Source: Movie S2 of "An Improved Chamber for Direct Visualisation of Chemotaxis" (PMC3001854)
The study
The authors describe a bridge chamber (the Insall chamber) for filming slow-moving cancer cells under a thin cover slip. Cells on the cover slip lie over a narrow gap, the bridge, between an inner and an outer well, and a gradient forms across the bridge by diffusion.

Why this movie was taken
It is the gradient condition, run alongside a control with serum-free medium in both wells. MV3 human melanoma cells were plated on fibronectin-coated cover slips and starved for 4 h in 0.1% serum. The inner well held serum-free medium and the outer well held medium with 10% foetal bovine serum; the serum source is to the right. The view is the narrow bridge in phase contrast, 10x objective, with no fluorescent marker, so grey levels do not report serum concentration. Single panel; one image every 5 min for 12 h (printed clock 0 to 720 min). Scale bar 100 µm.

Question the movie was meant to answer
How do the cells on the bridge move over 12 h in a serum gradient, and does their movement have any directional preference?

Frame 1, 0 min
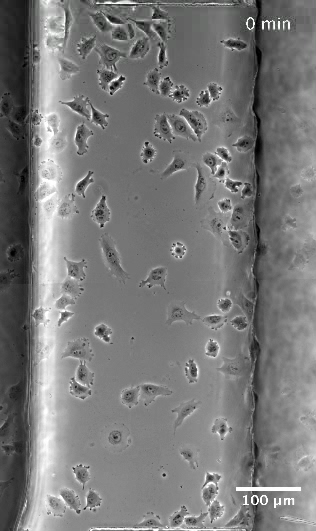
MV3 melanoma cells sit on a fibronectin-coated cover slip, which they grip through integrins. Cells of this kind crawl by pushing out a lamellipodium, a sheet driven by Rac and Arp2/3-branched actin, while myosin II contracts the body and pulls in the rear. Serum carries growth factors and lipids such as LPA, which act through surface receptors. In other melanoma work, LPA is a major attractant. Serum can also simply make cells move more (chemokinesis), so the test is whether cells on the bridge, about 330 µm wide, drift toward the serum well rather than just wander faster.

At clock zero the cells show no shared polarity. Many are compact, their edges studded all round with short, dark-tipped projections, as if small protrusions and adhesions compete with no dominant front; 4 h of starvation probably contributes. Others are spread or spindle-shaped, with long axes pointing in various directions, and few have a broad leading lamella. Cells lie singly and in loose groups on both sides of the bridge, leaving open substrate to cross. The gradient cannot be seen, but small molecules and proteins should need minutes to tens of minutes to diffuse across, so these cells probably have not yet responded to a stable one.

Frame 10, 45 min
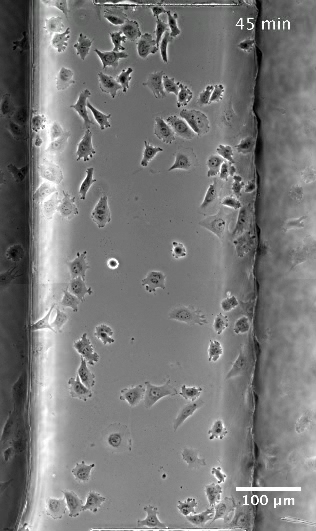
The cells are mostly remodelling their edges in place, and a minority have begun to polarise. Near mid-bridge, one spindle cell draws in its thin tail and spreads a broad, faint lamella on its serum-facing side, as expected when Rac-driven actin assembly wins at one edge and myosin II retracts the other. Another, lower down, extends a ragged front toward serum. A compact neighbour becomes three-cornered, while a cell farther down elongates and travels along the bridge rather than across it. Most others move less than a cell length, but these small shifts already lean one way: tracked cells move on average about 3 µm toward serum. That suggests a usable gradient is forming within the first 45 min, although so short a shift cannot yet separate guidance from chance.

A long, spread cell left of centre shortens by 15 min and is a bright sphere by 20 min, still round at 45 min. This is probably mitotic rounding, with adhesions dismantled and the cortex stiffened, although division is not yet visible and detachment or death remains possible. If mitotic, it was probably already in late G2; serum could not drive a whole cycle this fast.

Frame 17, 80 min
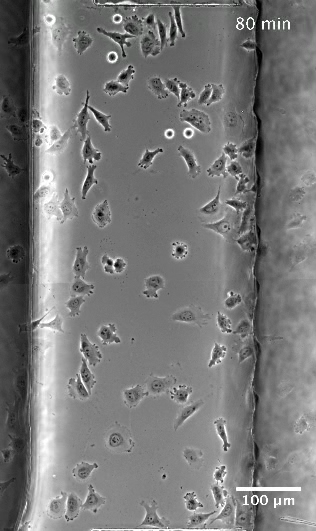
The clearest activity is cell division rather than migration. The rounded cell left of centre stays spherical through 60 min, is two touching spheres by 70 min, and by 80 min has become two daughters that are darkening and re-forming edge projections as they regain adhesion. That confirms mitosis, roughly 45 to 50 min after rounding. Six more cells are now bright spheres. The side-by-side pair near the upper middle are not sisters: one rounds by 55 min and its neighbour by 75 min. Most of the spheres lie in the serum-free half or mid-bridge, so a local serum effect is unlikely; probably these cells were already in G2.

Polarity remains unstable. The mid-bridge cell that had spread a serum-facing lamella has lost that front and now lies elongated mostly along the bridge, while the ragged-fronted cell lower down keeps its serum-facing edge but barely advances. Near the serum edge, a compact cell also stretches along the bridge. Most cells have moved less than a body length, yet their small shifts still average about 2 µm toward serum, so a bias is building without any cell holding a stable front.

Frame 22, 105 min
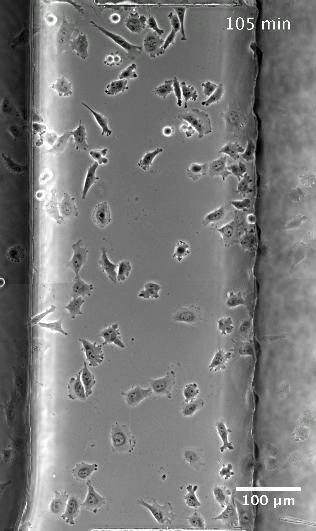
Division continues, while a few cells now complete whole crawling steps. Above mid-bridge, one sphere splits into two by 85 min and its daughters are still round at 105 min. The right-hand sphere of the side-by-side pair splits by 95 min, and its daughters are already roughening against the broad cell beside them; its neighbour stays round. The first daughters have respread within about 35 min, one elongated and the other compact, so they are probably rebuilding adhesions and polarity independently.

Toward the serum side, a spindle cell extends its front until it meets a neighbour's process. Its tail then detaches abruptly between 100 and 105 min, probably as myosin contraction overcomes rear adhesions, and its body draws in about 15 µm closer to serum. Contact could have guided this as well as serum. The ragged-fronted cell pulls back part of its serum-facing edge, and many others hold position. Even so, the few larger shifts point toward serum and tracked cells average about 2 µm that way, so the bias is small but shared.

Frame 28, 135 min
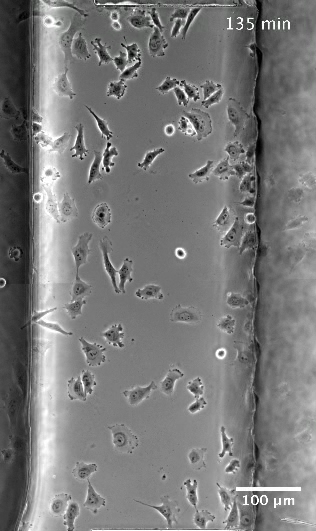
A few cells now complete steps with a serum-facing component, alongside continuing division. Below mid-bridge, a spread cell pulls away from its neighbour and advances about 15 µm toward serum behind a broad front, while the neighbour stays put. Near the bottom, another shifts its body that way and trails a long tail toward the serum-free side, so its protrusion is outrunning rear release. Others follow different axes: near the top, a long spindle abruptly loses its tail by 120 min and compacts, while left of centre another shortens along the bridge by 135 min. Serum may be biasing some fronts, but no shared drift is visible.

The daughters above mid-bridge respread by 120 min, and the sphere near the top splits by 130–135 min. A mid-bridge cell rounds by 115 min and one near serum by 125 min, probably entering mitosis. The remaining sphere of the side-by-side pair is undivided after at least 60 min, suggesting slow mitosis, arrest or death.

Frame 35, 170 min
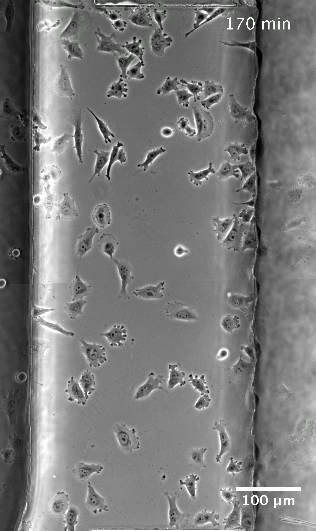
Cells continue to make individual crawling steps, several with a serum-facing component, but without a common axis. Near the bottom, the long-tailed cell releases its rear by about 145–150 min and draws its body toward serum, then extends along the bridge instead, so its polarity does not persist. Below mid-bridge, the leading cell loses its broad front and becomes compact and studded, while its previously stationary neighbour advances roughly 15 µm in the serum direction. Near the top, a spindle also stretches diagonally that way. Against these, the long mid-bridge cell withdraws its lower end and gathers up the bridge, and a cell at the serum edge extends a thin process toward the serum-free side. Tracked cells shift serumward by less than 2 µm on average, a lean rather than an alignment.

The daughters near the top have respread, but the old unpaired sphere, rounded for at least 95 min, repeatedly turns oval without dividing. Slow mitosis, mitotic arrest or dying could each hold it there, with its contractile cortex probably deforming it. The mid-bridge sphere has a small bulge by 170 min, possibly a bleb, with no completed division yet.

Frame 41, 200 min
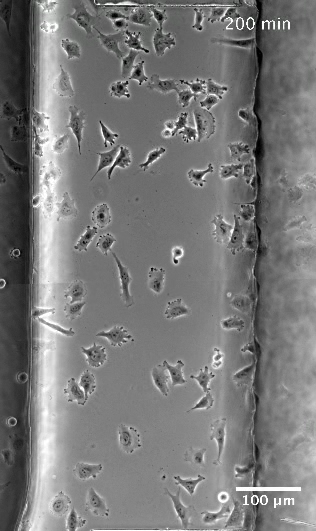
The undivided sphere from the side-by-side pair finally completes division. It turns oval, and by 195 min two similar rounded daughters lie beside the spread cells, at least 120 min after rounding. A prolonged prometaphase, held by the spindle checkpoint, could explain the delay. The mid-bridge sphere instead pushes out a protrusion that shrinks and reappears at different sides through 200 min. This suggests blebbing, with cortical pressure bulging weak membrane sites, in a slow or troubled mitosis, or in death. The sphere near serum becomes lobed by 195–200 min, but whether it is dividing or blebbing is unclear. Another cell rounds near the bottom by 175 min.

Crawling remains episodic. Below mid-bridge, the following cell advances about 15 µm toward serum until it meets its largely stationary neighbour. Left of centre, a spindle abruptly withdraws its tail by 175 min with little further travel, while a mid-bridge cell turns from across the bridge to along it. Individual cells repolarise, but no population drift is evident.

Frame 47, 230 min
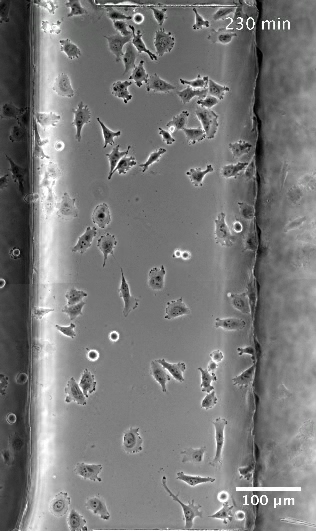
Mitosis again dominates this interval. The mid-bridge sphere resolves by 215 min into two similar, still-rounded bodies, about 100 min after rounding, so its earlier bulges were probably cortical blebs during a slow division. The lobed cell near serum also divided: by 230 min one daughter has a spread, studded edge while its sister remains rounder. About six more cells have rounded since 200 min, one left of centre collapsing from spread to spherical within about 10 min. They lie on both sides of the bridge, arguing against a serum-restricted mitotic response.

Tail release continues to power steps on different axes. Near the serum-free edge, a long cell detaches its rear by 210 min and gathers at its serum-facing end, while near the bottom another moves its body about 15 µm serumward, drawing out a long tail. By contrast, a thin spindle near the top at the serum edge retracts that end by 225 min and gathers away from serum, and the long mid-bridge cell shifts along the bridge. Averaged over all tracked cells the shift is still serumward, by less than 2 µm.

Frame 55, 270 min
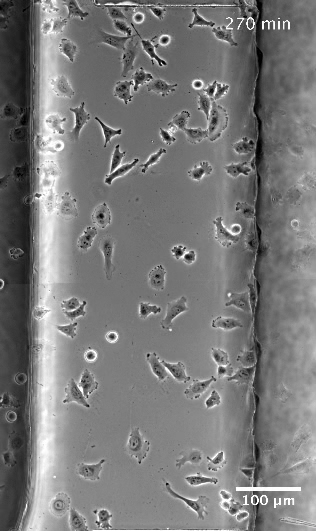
Several cells now make clearer serumward steps, yet polarity is still set cell by cell. The long mid-bridge cell releases its tail between 235 and 245 min, compacts, then turns and moves about 25 µm toward serum by 270 min, suggesting that rear retraction freed it to choose a new front. In the upper serum-side cluster, a large spread cell advances a broad, smooth lamella about 15 µm serumward, probably Arp2/3-driven, while a dark neighbour slides along its other side, so free space could also steer it. Near the bottom, the long-tailed cell again draws its body toward serum. Against these, a long cell near serum collapses along the bridge, and a pair below mid-bridge separates, one partner moving away from serum.

Division continues: the mid-bridge daughters respread, two cells near the top round by 245–250 min, and at least one sphere near the bottom splits. The left-of-centre spheres remain undivided. Despite the conspicuous serumward steps, tracked cells as a group barely shift across the bridge in these 40 min, so these few movers do not represent the population.

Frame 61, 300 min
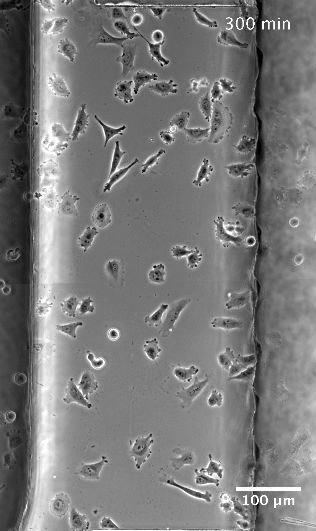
Contact and rear release, rather than a shared axis, shape this interval's steps. A touching pair below mid-bridge separates by about 285 min: one cell leads with its dark-tipped edge along the bridge, while its partner leads serumward, thins its tail and releases it by 300 min. This resembles contact inhibition of locomotion, where colliding cells suppress protrusion at the contact, so the serumward partner need not be reading serum. Conversely, a compact mid-bridge cell moves about 15 µm serumward, then aligns against its spread neighbour. Left of centre, a long cell draws its trailing end into a thin tail that snaps in between 295 and 300 min, leaving a fan-like front after travelling mainly along the bridge.

Spheres near serum divide by about 280 and 290 min; the first pair is multilobed by 300 min, probably blebbing. One left-of-centre sphere elongates and becomes bent and two-lobed, perhaps in cytokinesis, while its companion stays round. Population bias remains unproven.

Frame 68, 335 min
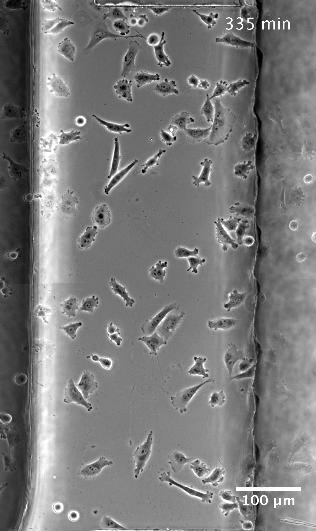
Mitosis and cell-by-cell repolarisation continue. Left of centre, the long-rounded sphere divides by 325 min, and its daughters regrow edge projections by 335 min; the sphere near the top divides by 320 min. The bent, two-lobed cell keeps its thin-necked, unequal form throughout, weakening my cytokinesis reading: persistent blebbing or stalled, abnormal division are possible. The blebbing pair near serum instead darkens and resumes spreading. Two adjacent cells at the serum-free side near the bottom both round by 320 min, and a spindle higher up by 330 min, probably entering mitosis.

Crawling has no single axis, but its larger steps favour serum. Below mid-bridge, a studded cell moves nearly 20 µm serumward, while the cell below it widens its lamella away from serum and draws out a serum-facing tail. A spread cell left of centre narrows, then moves mainly along the bridge. Another cell trails retraction fibres as it meets an aligned pair. Opposing fronts argue against strong serum control over every cell, yet tracked cells still average about 2 µm toward serum.

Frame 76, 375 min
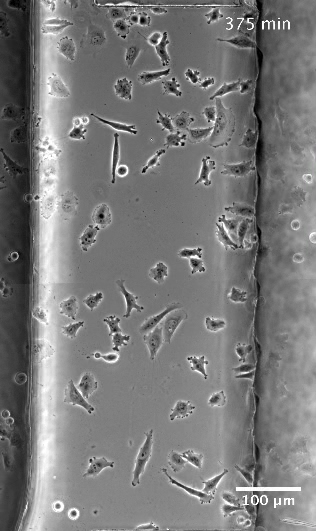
Mitosis and rear-driven repolarisation still set the pace. Left of centre, one of two touching spindles collapses into a sphere between 340 and 350 min, probably entering mitosis, while its partner stays long. The sphere above them divides between 370 and 375 min, and the two near the bottom remain undivided. The daughters born around 325 min have respread as separate studded cells. A bright, compact pair beside the serum-side cluster also spreads into two cells, probably by rebuilding integrin adhesions. The bent, thin-necked cell still has not separated, further weakening a normal cytokinesis reading.

Below mid-bridge, the cell that led away from serum releases its serum-facing tail by about 355 min, then becomes compact and studded: one completed step, after which polarity is lost. Near the top, a spread cell likewise loses its long serum-facing process by 370 min and flattens toward the serum-free side. Conversely, a mid-bridge cell advances about 15 µm diagonally serumward behind a broadened front. These opposing steps are real but the minority: averaged over tracked cells, the shift is about 2 µm toward serum.

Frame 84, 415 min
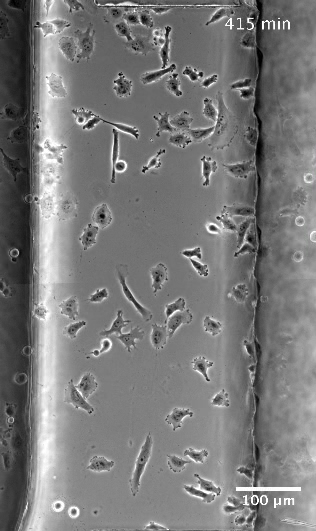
Rear retraction and contact again shape most steps. Mid-bridge, a branched cell loses its side processes and stretches into a spindle by 400 min, its leading end running diagonally serumward towards a group of three cells. One of the three pulls in its serum-free-side end between 400 and 410 min and gathers at its serum-facing end, while the lower one withdraws its tail and separates. Myosin-driven retraction triggered by the approaching spindle could explain this as well as serum. Near the bottom, a long cell also shortens serumward, while its neighbour loses a serum-facing process by 395 min. Overall, the larger moves run serumward and tracked cells average about 2 µm that way.

Near the top, a sphere that rounded at about 240 min divides by 380–385 min, another mitosis lasting well over 2 h. An elongated cell beside the serum-side cluster becomes a sphere within 5 min, then turns oval and pointed by 415 min; mitotic rounding or abrupt detachment could fit. The newest left-of-centre daughters have respread within about 40 min. The sphere below them and the two near the bottom remain undivided, the latter after at least 95 min, and the thin-necked cell pivots but stays joined.

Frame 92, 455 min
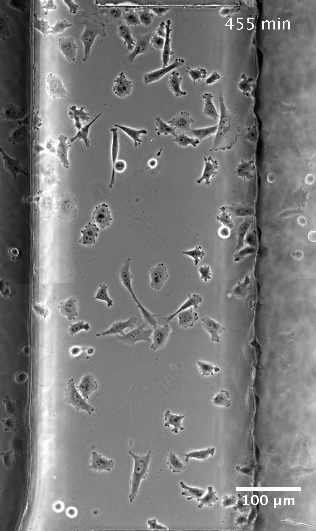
Contact now seems to redirect polarity mid-bridge. The spindle heading diagonally serumward reaches the group by about 430 min, then its body shifts back toward its far, serum-free-side end, leaving a thin process at the contact. From the same meeting point, one group member moves its body about 20 µm serumward behind a studded front, drawing out a tail. Opposite responses around one contact fit contact inhibition of locomotion, probably through local Rac suppression and RhoA-driven contraction, better than serum guidance alone. Above, left of centre, a spindle loses its long serum-free-side process by 430 min and keeps a forked serum-facing front, with little further travel.

The pointed cell by the serum-side cluster is spherical by 430 min, favouring mitotic rounding; a spindle above mid-bridge also rounds abruptly between 420 and 430 min. The thin-necked cell folds its two unequal bodies together around 430–445 min, then opens out again with a thread between them by 455 min; abnormal division or fragmentation remains possible. The bottom spheres, undivided after at least 135 min, may be arrested or dying.

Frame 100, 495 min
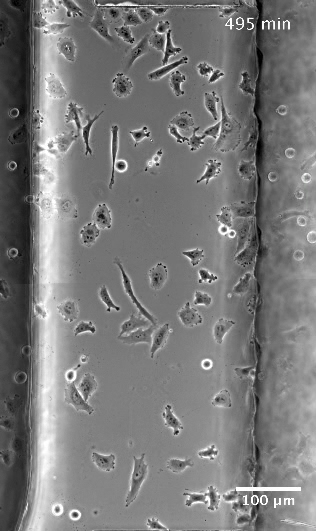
Rear release now produces a clear run of serumward steps. The cell that left the mid-bridge group drops its long tail between 480 and 490 min and gathers at its serum-facing end, about 15 µm on, completing the step begun at contact. A cell still in the group pulls in its serum-free-side process, as does the forked cell left of centre, by 480 min. Near the bottom, a long cell also shortens serumward. Myosin II is probably retracting rears behind fronts already anchored toward serum. Against a shared axis, the contacting spindle extends its far end away from serum while staying attached, and another group member stretches along the bridge. Tracked cells average just under 2 µm toward serum, with no large step the other way.

The sphere by the serum-side cluster divides by 475 min, confirming mitosis. The one above mid-bridge lengthens and lobes, probably dividing. Below mid-bridge, a studded cell rounds within about 15 min. The thin-necked cell remains two unequal bodies on a thread, still neither splitting nor respreading. The bottom spheres remain undivided after at least 175 min.

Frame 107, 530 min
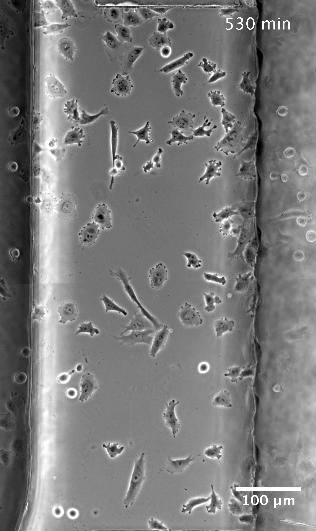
Prolonged mitosis resolves in one cell while serumward steps continue elsewhere. Left of centre, the sphere beside the spindle splits by 510 min, about 160 min after rounding, so a long delay again did not mean permanent arrest. Its daughters bleb and begin regrowing edges by 530 min. The lobed cell above mid-bridge has become two darkening, studded bodies, supporting division. A branched cell near the top rounds within about 10 min, and a spread cell near the serum-free side within 5 min, probably entering mitosis.

In the serum-side cluster, the large cell withdraws its long process; a dark neighbour moves about 25 µm diagonally serumward along its edge, and the star-shaped cell behind sends branches the same way. Freed space and lost contact could explain this without chemotaxis. The forked cell loses its lower process, and another near the bottom gathers about 20 µm diagonally serumward. Against these, the contacting spindle broadens its serum-free-side end. The bottom spheres remain undivided after at least 210 min.

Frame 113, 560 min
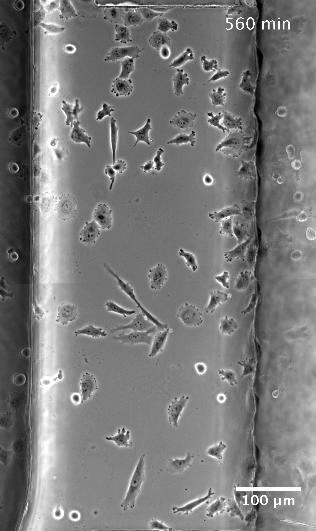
Several cells now complete serumward steps, mostly through sudden rear release, as new mitoses begin on both sides of the bridge. Left of centre near the serum-free side, a spindle stays attached to a studded neighbour until 550 min, then detaches within 5 min and gathers almost 30 µm serumward, probably as myosin II tension exceeds rear adhesion. The star-shaped cell leaves its neighbour by 535 min and moves about 20 µm towards the serum-side cluster. Below mid-bridge, two shorter cells gather about 10–15 µm the same way. Both longer steps began as separations from neighbours, so contact release could explain their direction. Against them, the contacting spindle narrows but still reaches away from serum.

Two spread cells near the serum-free side round by 540 and 550 min, and two serum-side cells by 550 and 555 min, one within 5 min; all are probably entering mitosis. The daughters beside the upright spindle regrow studded edges, while the bottom spheres remain undivided after at least 240 min.

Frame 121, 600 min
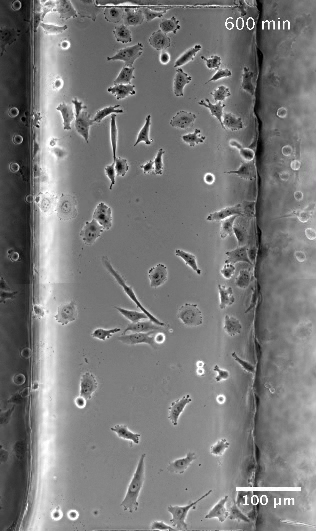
Mid-bridge, several cells make serumward steps, each under local constraints. Beside the stationary contacting spindle, two cells each move about 15–20 µm toward serum, both closing on the group they had been approaching. Nearer serum, a spindle releases its long tail by 595 min and gathers about 15–20 µm serumward, probably through myosin II contraction. A branched cell left of centre sends its front serumward past the upright spindle's tip. Against these, the formerly forked, four-armed cell left of centre loses its side branches and polarises along the bridge, while near the bottom a long cell broadens away from serum, leaving a thin serum-facing tail. On balance tracked cells still shift about 2 µm toward serum.

One group member rounds by 575 min, probably for mitosis. The large serum-side cell collapses between 565 and 575 min and pushes out a lobe; blebbing mitosis or detachment could fit. A right-of-centre sphere splits into two bodies by 585 min, about 2 h after rounding, while others deform transiently and re-round, suggesting cortical blebbing. The bottom spheres remain undivided after at least 280 min.

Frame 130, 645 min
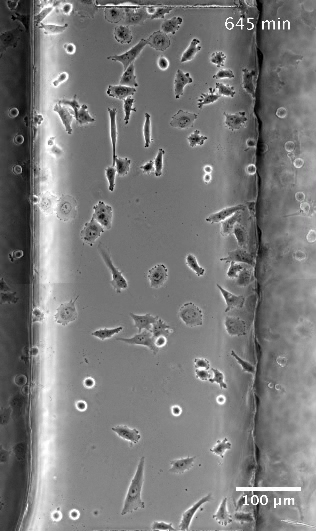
Mid-bridge, the long contacting spindle finally ends its contact, and away from serum. Its tip withdraws steadily from about 620 min and is clear of the group by 640 min, having retracted roughly 80 µm by 645 min, probably through myosin II contraction. Two group members then occupy positions about 20–30 µm serumward, near where it had been, so freed space could explain their move as well as serum. Left of centre, the branched cell moves about 30 µm serumward past the upright spindle's tip, then turns along the bridge. Nearer serum, the star-shaped cell loses its serum-facing tail between 630 and 640 min and gathers the other way. These opposing retractions do not cancel the lean: tracked cells average about 2 µm toward serum.

A mid-right sphere divides by 630 min, and the pair born around 590 min respreads, supporting division. Two studded cells below mid-bridge round by 630 and 645 min, probably entering mitosis. The lobed serum-side cell has left its site by 610 min, favouring detachment, although a small body remains at the edge. The bottom spheres remain undivided after at least 325 min.

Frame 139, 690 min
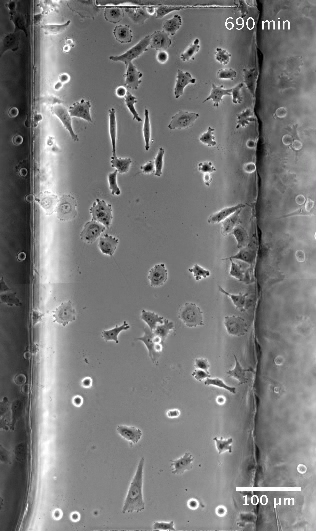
Mitosis is the more synchronous activity now, while a few cells nearer serum step serumward. Near the top, toward the serum-free side, one sphere splits by 655–660 min; the one below it keeps changing between round and dumbbell and is two unequal, joined bodies by 690 min, so blebbing or abnormal division fits better than a clean split. The rounded group member divides by 650 min, its daughters still round, and a sphere below mid-bridge is pinching into two by 690 min, about an hour after rounding. Of the mid-right pair, one daughter regrows studded edges by 680 min while its sister stays rounder. A spread cell left of centre rounds between 650 and 660 min, as do two bottom neighbours on the serum side; mitotic entry is likely, though detachment is possible. The older bottom spheres remain undivided after at least 370 min.

Near serum, a studded cell moves about 15 µm serumward, and a pair above shifts similarly, one drawing in its trailing tail by 690 min. A cell left of the mid-bridge group forks its front toward serum. Against these, the former contacting spindle collapses toward its far end: its body moves about 55 µm, mainly along the bridge, and joins a touching pair by about 680 min, reversing the direction in which it had reached the group.

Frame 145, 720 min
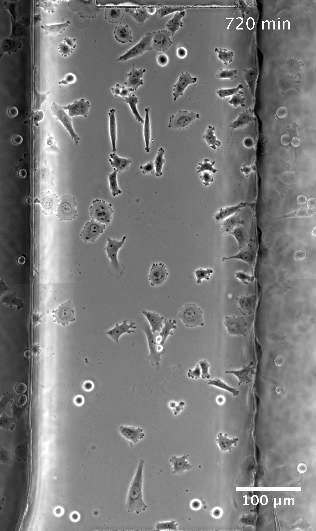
The last half hour ends with cells leaving mitosis and a few serumward steps. In the upper serum-free half, a sphere beside a spindle splits by 700 min, and its daughters are blebbing by 715 min. The pinched sphere below mid-bridge also separates, then becomes multilobed. The divided top-left pair regrows studded edges, as does the rounder mid-right sister, probably as integrin adhesion returns; the unequal dumbbell below that pair shrinks to one sphere with a ragged fragment, favouring failed division or fragmentation. Near the top, an elongated cell rounds within about 10 min. The bottom spheres remain undivided after at least 400 min, making death or permanent arrest likelier than slow mitosis; three younger spheres are still whole 165–210 min after rounding.

At the upper serum edge, the branched cell withdraws its serum-free-side tail and gathers about 15–20 µm serumward; lower down, a long-tailed cell does likewise. The left-of-centre cell leaves its two neighbours and spreads a faint lamella mainly along the bridge.

Over 12 h, tracked cells drift serumward at about 2.5–3 µm/h, against about 0.3 µm/h in the serum-free control. This supports weak chemotaxis carried by unreliable single steps, with slightly greater movement overall in serum.

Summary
MV3 cells crawl by extending an actin-driven front, gripping fibronectin through integrins and pulling in the rear, probably with myosin II. At 0 min the cells are studded or spindle-shaped with no common polarity. From 45 min some form serumward fronts, but many are soon lost. Movement is episodic: a front extends, a tail thins and releases, often within 5–10 min, and the body shifts about 15–30 µm before polarity is reset. Individual steps run toward serum, along the bridge and away, yet the average drifts serumward from the first 2 h (about 4 µm/h) and stays serumward later (about 1–3 µm/h). Contact redirects some cells, most clearly at 430–455 min; one long contacting spindle withdraws away from serum by 640 min and crosses to another pair.

Division continues on both sides of the bridge from the first hour to the end. Cells round up, split and respread, commonly within about 35–40 min of splitting. Rounding to division ranges from about 30–50 min to about 160 min. A bottom pair stays undivided from 320 to 720 min.

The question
Yes, a weak preference for serum. Tracking the bridge cells gives a mean drift toward serum of about 2.5–3 µm/h (95% interval roughly 1.8–4.0) and none along the bridge. In the serum-free control it is about 0.3 µm/h (−0.4 to 1.0). Net shifts above 8 µm in an hour split 43 serumward to 10 opposing, against 18 to 20 in the control. So the drift is directional, not just faster wandering, although hourly displacement is also somewhat larger with serum (about 8 against 6 µm), so chemokinesis may contribute. Bias is far from alignment: nearly half the large moves run mainly along the bridge, and no migrating front forms. Limits: one film per condition and automatic tracks that break at contacts and divisions. Serum is a mixture, so the attractant is not identified; in other melanoma lines LPA is the main one in serum (PMC4196730).

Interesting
1. Mitotic duration varies widely. Slow divisions could reflect spindle-checkpoint delay, imaging stress or starvation; strong fluorescence illumination prolongs mitosis in other cells (PMC10620154), though this movie is phase contrast. Long-lived spheres also accumulate in the serum-free control, so serum is not required. The bottom pair may be arrested or dying. I am confident of the slow divisions, but not of the cause or the pair's fate. Histone and tubulin reporters, a death dye and lower light exposure would test these.

2. Contact may override serum cues in single collisions. At 430–455 min, touching cells shift in opposite directions and the population drift is near zero, suggesting contact inhibition of locomotion. Confidence is moderate to low: in other melanoma lines in this chamber type, contact did not steer dispersal (PMC4196730). Compare turning after collisions with isolated cells, with and without a gradient, using Rac and RhoA biosensors.

3. Despite repeated divisions, the bridge does not fill: detected cells fall slightly, from about 55 in the first hour to 48 in the last, and from 59 to 55 in the control. Bright spheres also appear over the outer well in both conditions. Cells may be leaving by crawling, detaching or dying, although the spheres' origin is unseen. Confidence is low because touching cells merge in such counts. A wider view with nuclear labels and a death dye could balance births, exits and losses.

